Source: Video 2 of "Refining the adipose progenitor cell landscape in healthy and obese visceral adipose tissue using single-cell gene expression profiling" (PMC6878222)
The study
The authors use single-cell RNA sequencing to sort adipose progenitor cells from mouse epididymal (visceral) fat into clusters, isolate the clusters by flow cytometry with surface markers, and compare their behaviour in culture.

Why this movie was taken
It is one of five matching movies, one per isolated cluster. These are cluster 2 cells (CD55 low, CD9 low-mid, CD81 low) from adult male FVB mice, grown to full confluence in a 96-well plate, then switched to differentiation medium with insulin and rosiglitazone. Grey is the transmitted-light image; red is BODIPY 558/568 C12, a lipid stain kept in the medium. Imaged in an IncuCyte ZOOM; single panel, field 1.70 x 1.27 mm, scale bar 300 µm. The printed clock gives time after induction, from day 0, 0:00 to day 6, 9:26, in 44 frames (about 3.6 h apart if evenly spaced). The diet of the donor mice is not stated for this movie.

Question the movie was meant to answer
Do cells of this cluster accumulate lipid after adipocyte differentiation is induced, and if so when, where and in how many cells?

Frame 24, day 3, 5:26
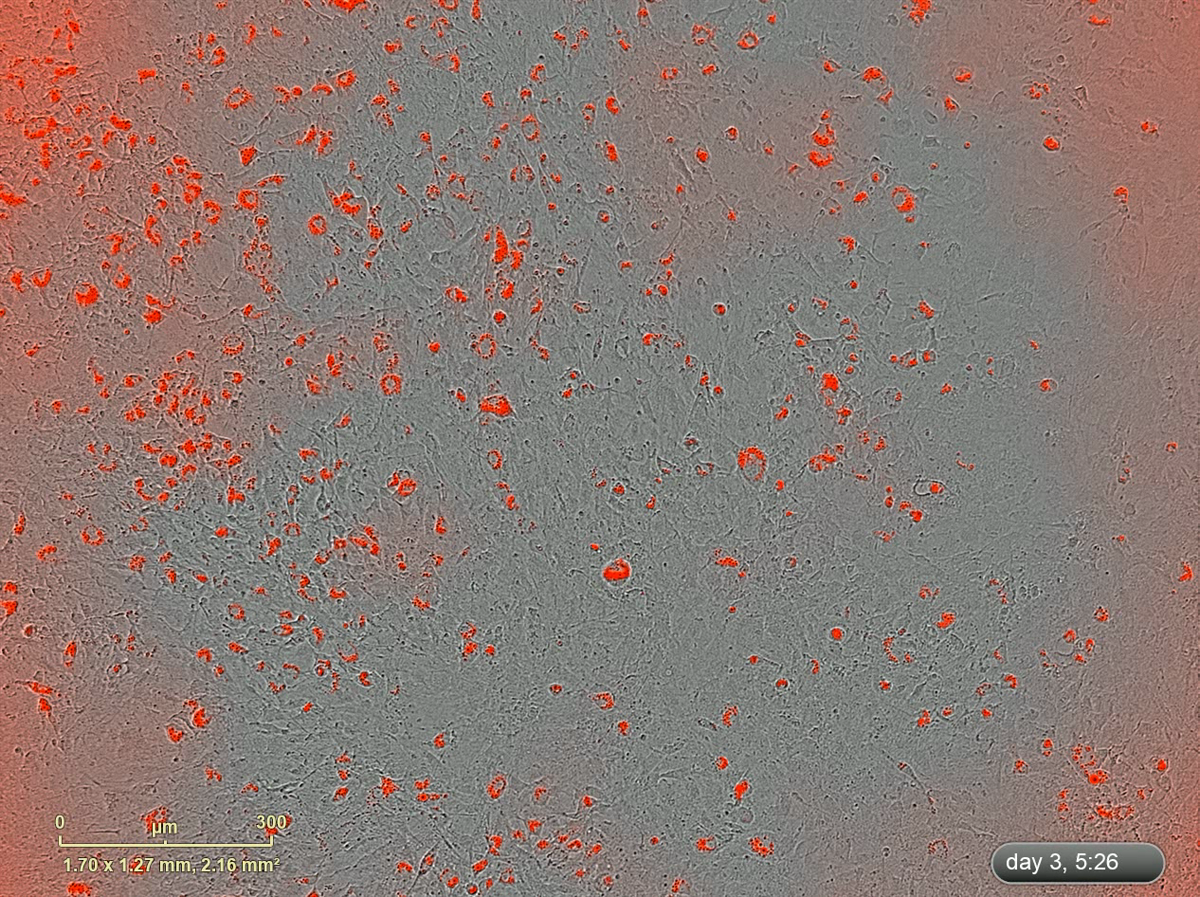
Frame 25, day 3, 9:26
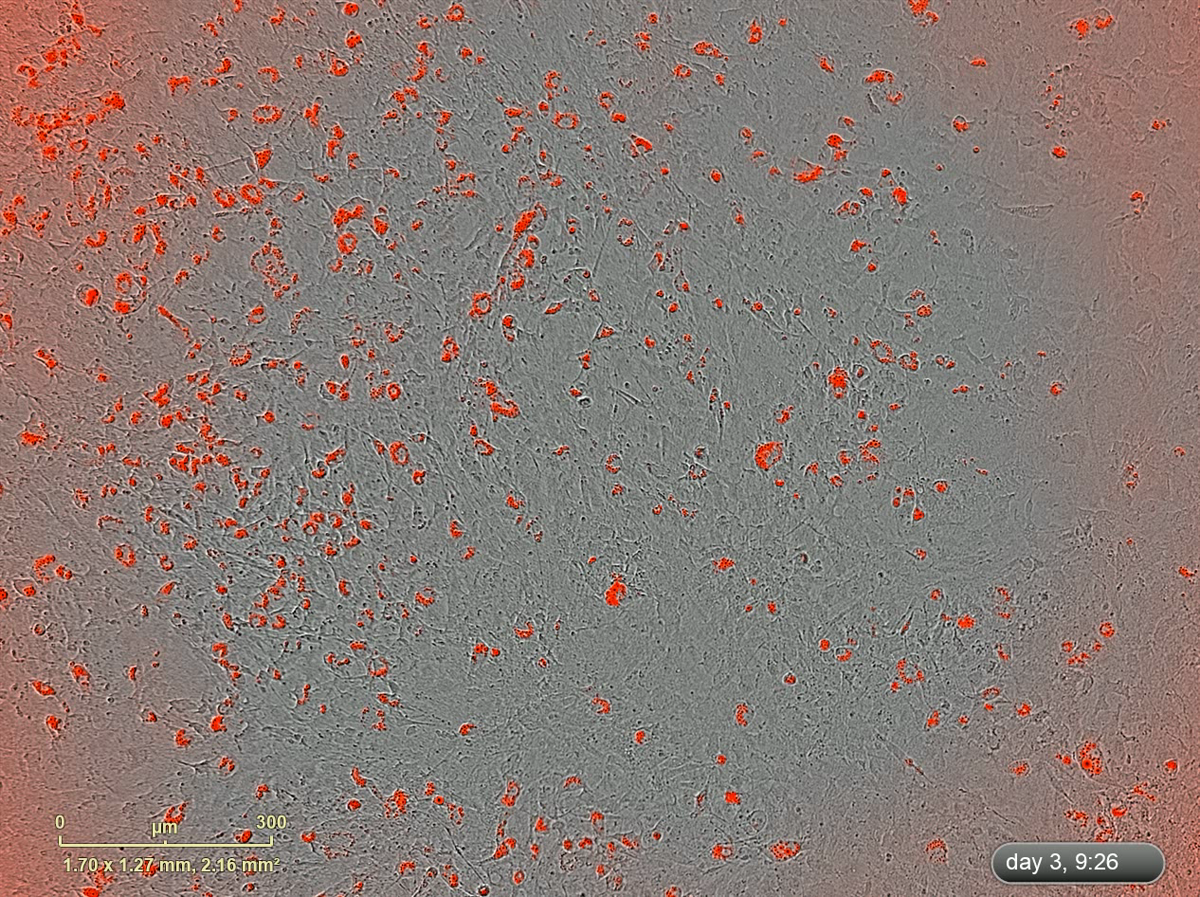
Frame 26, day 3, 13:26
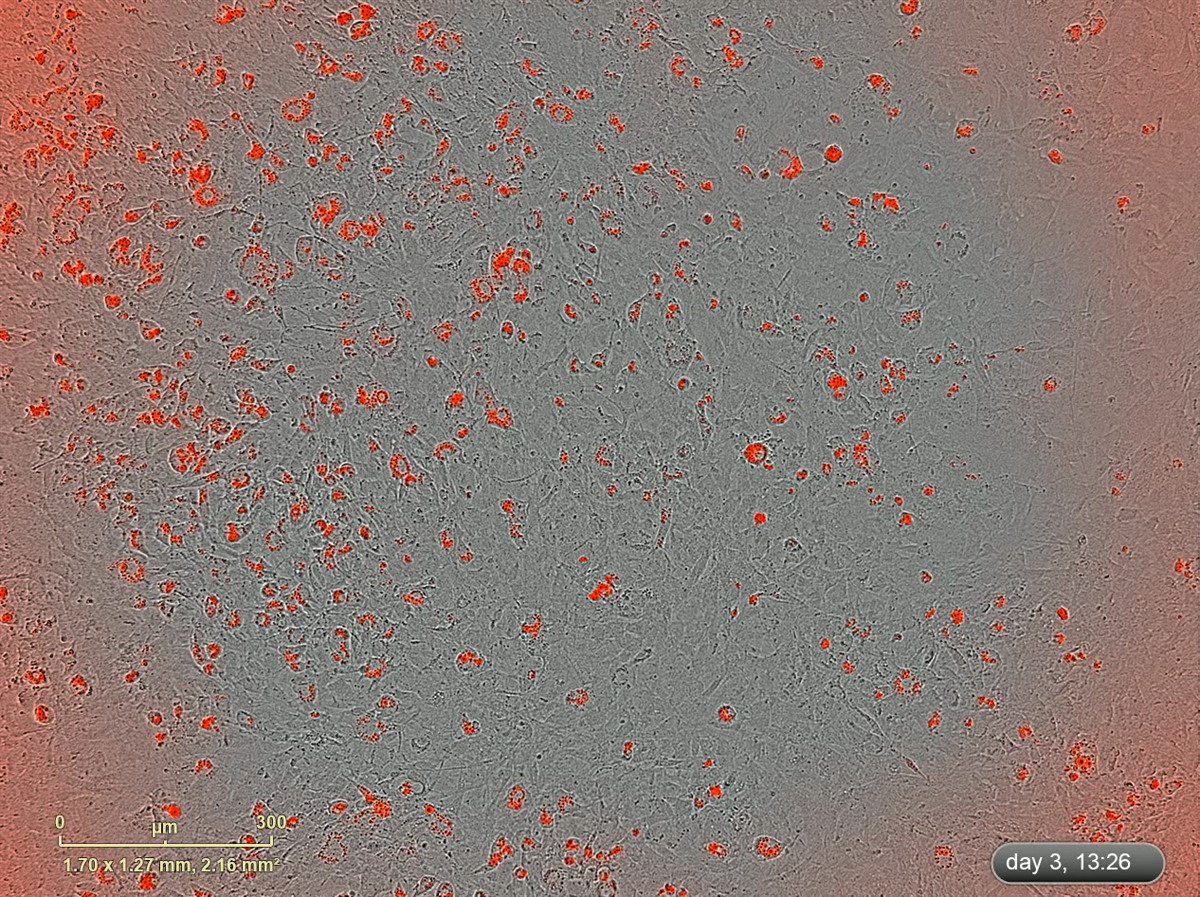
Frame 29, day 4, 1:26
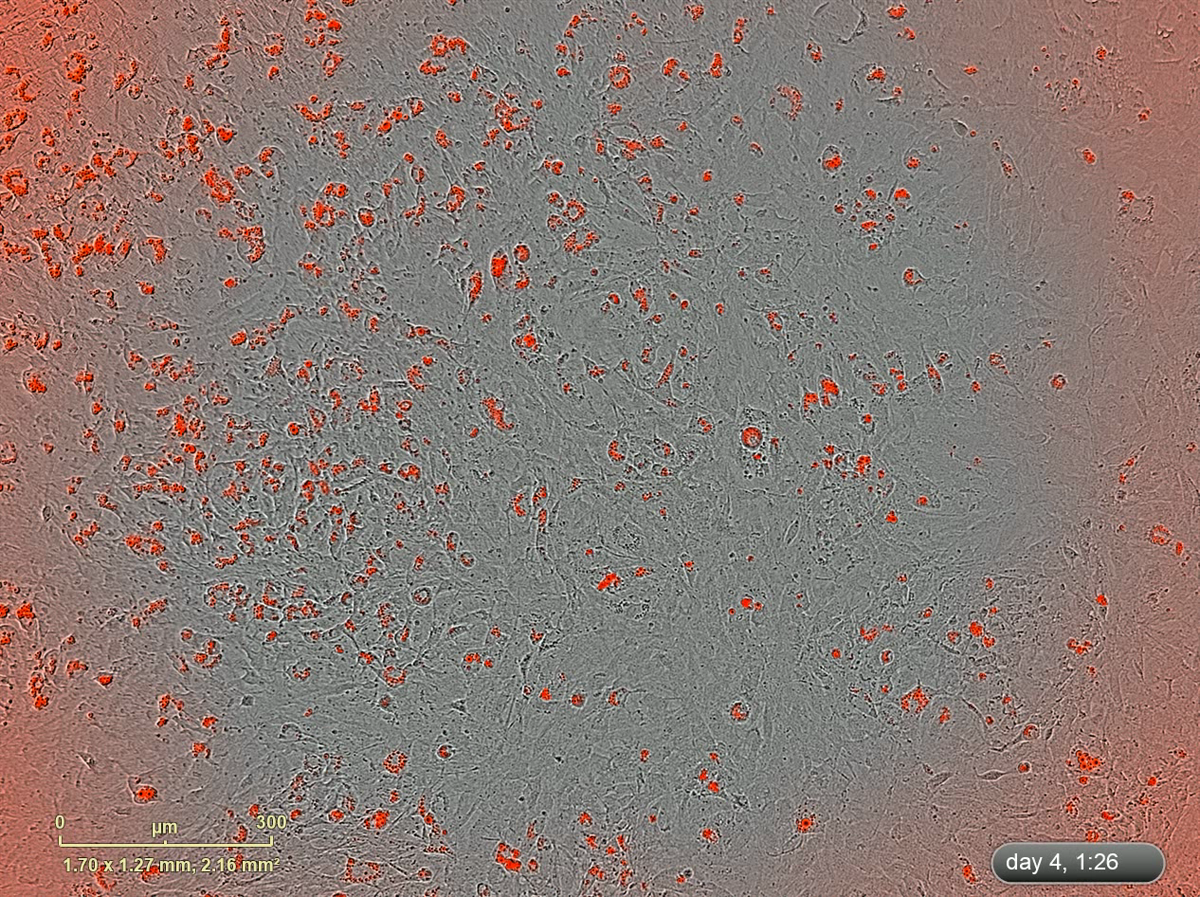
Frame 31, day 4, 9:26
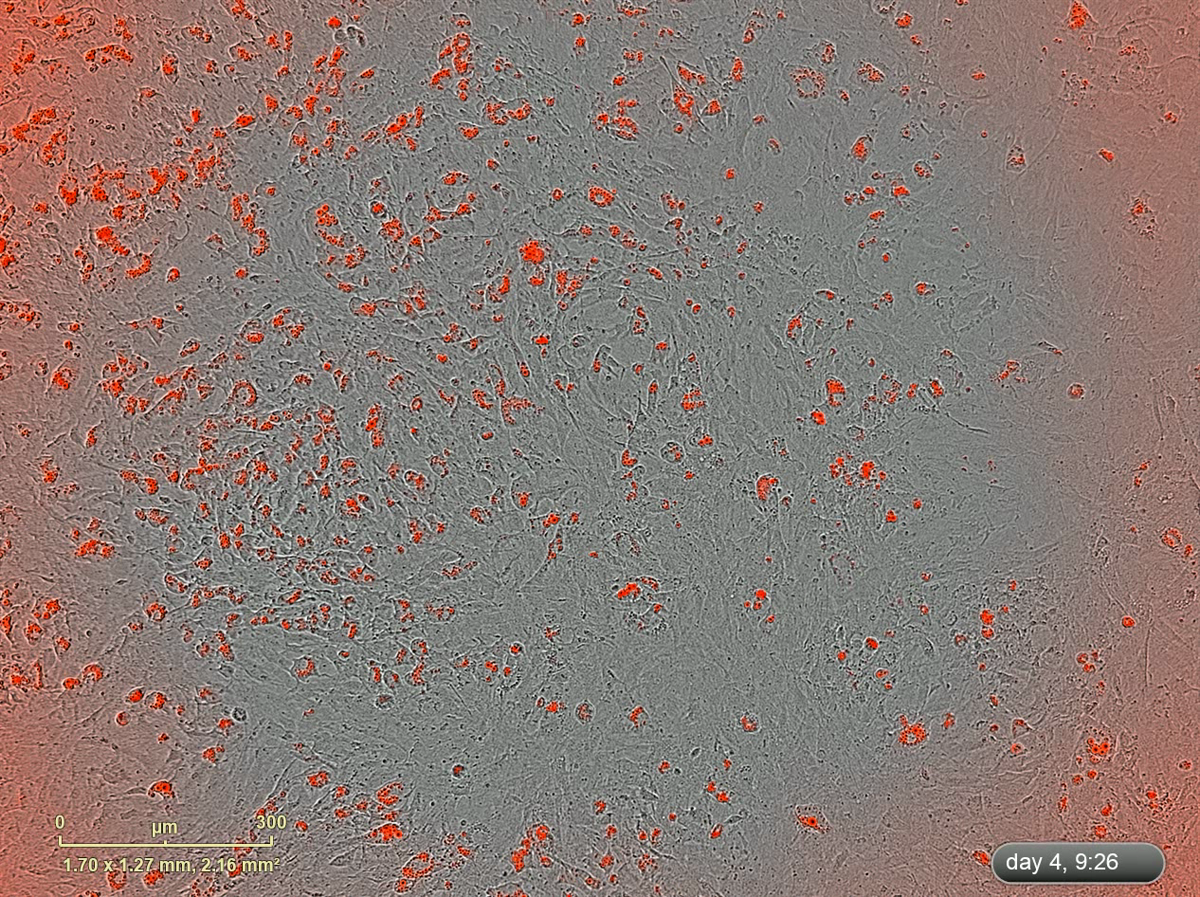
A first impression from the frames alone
Very large loaded cells stay round for many hours and then respread without dividing: possible mitotic arrest and slippage rather than simple loss of adhesion. Seen: the cell right of centre keeps a round outline and closed droplet ring around a clear centre for about 12 h, then opens. The one near the left edge, if it is one cell, is round for about 28-32 h with one interruption, then a granular spread mass lies in its place. No daughter pair is clear. The spheres measure roughly 35-40 µm by eye against the scale bar, large for rounded fibroblast-like cells, which in suspension are usually about half that width. Established knowledge: cells held at the spindle checkpoint can stay round for many hours and then exit as single polyploid cells. Inference: the notes rejected mitosis because rounding lasted too long, but that only excludes normal mitosis. A droplet-packed cell might enter mitosis, fail to divide and slip out larger and polyploid. Plain contractility, weak adhesion or a cell-in-cell event remain at least as likely.

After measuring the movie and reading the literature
Fat-loaded cells round up for hours, then reflatten
A few young fat cells in culture pull into a ball for hours and flatten again with no visible division; nothing in the movies shows whether they were stuck in cell division, and ordinary reversible rounding is the simpler, still untested, explanation.

The tests that would decide this, a nuclear or mitotic marker and a contractility inhibitor, cannot be run on these movies. What can be judged is the shape of the cells over time.

As preadipocytes fill with fat, most stay spread or irregular, but a few contract into smooth bright-edged spheres. Of the three cells named, one is clear. Right of centre, a large spread cell with a droplet crescent (frames 22-25) becomes a sphere (26-29) and spreads again (30-33). It is round for at least 12 h and less than 20 h, 27-33 µm across, with no daughter pair. The left-edge cell is 31-40 µm and round in 34-36, irregular in 37 and round in 38-42: two episodes, if it is one cell. The middle cell is round in one frame only.

One more full cycle was found in V1 (1 of 11 candidates) and one in V3 (1 of 9), none in V4 (0 of 9) or V5 (0 of 10). That makes three clear cells and one probable, in three movies, with no daughters. The behaviour is therefore not confined to cluster 2, but I claim nothing about its rate.

Is this blocked mitosis? Nothing shows it, and nothing strictly excludes it. A droplet-free window is measurable while round in 4 of 4 frames of the right-of-centre cell, 2 of 2 in V3 and 3 of 4 in V1. Against reading it as an interphase nucleus, it halves on rounding, is unstable or missing in the left-edge cell, is not measured in the V4 cell, and is no larger than ordinary gaps between droplets. Better arguments against a single arrest are that the left-edge cell rounds twice and moves about 75 µm while round, against a field shift of about 1 px, though its identity is only probable. Large size before rounding removes size as evidence for doubling during it.

I favour reversible interphase rounding (about 60%), inferred. Contact or stacking with a droplet-filled neighbour follows (about 20%), then slippage and mistaken identity (about 10% each).

The passages and figures examined in the source paper do not report it. The nearest paper opened, PMC5407891, shows droplet-bearing adipocytes dividing and binucleate adipocytes; PMC4237323 describes rounding with lipid loading. What remains new is a reversible version in three clear primary cells, a modest addition. Imaging with a nuclear reporter every 5-10 minutes would settle it.

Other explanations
(a) Stacking or cell-in-cell contact, about 20%. For: dark non-red droplets surround the right-of-centre sphere in frames 26-29; the left-edge sphere ends in contact with a granular neighbour. Against: no enclosing membrane is resolved, and the V1 and V3 cells round with no such host. (b) Mitotic arrest then slippage, about 10%. For: long rounding, no daughters in 4 cells, clear zone that shrinks on rounding, precedent for dividing and binucleate adipocytes. Against: repeated rounding and movement in the left-edge cell (probable identity), no known trigger for arrest, no multinucleation seen afterwards; none is decisive. (c) Different cells in one place, or death of one and arrival of another, about 10%: a real possibility for the left-edge cell across frames 37 and 43, unlikely for the right-of-centre cell.

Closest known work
Nearest: PMC5407891 (opened, passages): live phase-contrast of 3T3-L1; droplet-containing cells caught dividing, binucleate adipocytes on days 10 and 20; authors propose droplets cause cytokinesis failure. Same: lipid-loaded adipocytes and the polyploidy idea. Different: division and nuclei are shown; passages read do not describe long rounding and respreading. PMC4237323 (opened, passages): OP9-K cells become round with a peripheral nucleus as they fill with lipid. Same: rounding with lipid loading. Different: a progressive change, reversal not described. PMC6258763 (opened, passages): lipid droplets accumulate in drug-arrested mitotic cells and after slippage. Different: drug-induced, and arrest precedes lipid. PMC8875441 seen only as an abstract opening. What is left as new: an hours-long, reversible rounding in 3 clear cells of primary visceral cultures.

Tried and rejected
A persistent nucleus as a refutation of mitosis: weakened by a background-relative measurement, which gave small, varying or absent windows in the left-edge and V4 cells. Automatic linking of round objects: too conservative, used for candidates and rough counts only; a first version gave no output. A mirror-image lipid pair in V5 looked like division but is two cells approaching from frame 14. I found no clear division of a loaded cell as a positive control, so at 4 h sampling the lack of daughters is modest evidence. Clear-zone size was not taken as nuclear size.

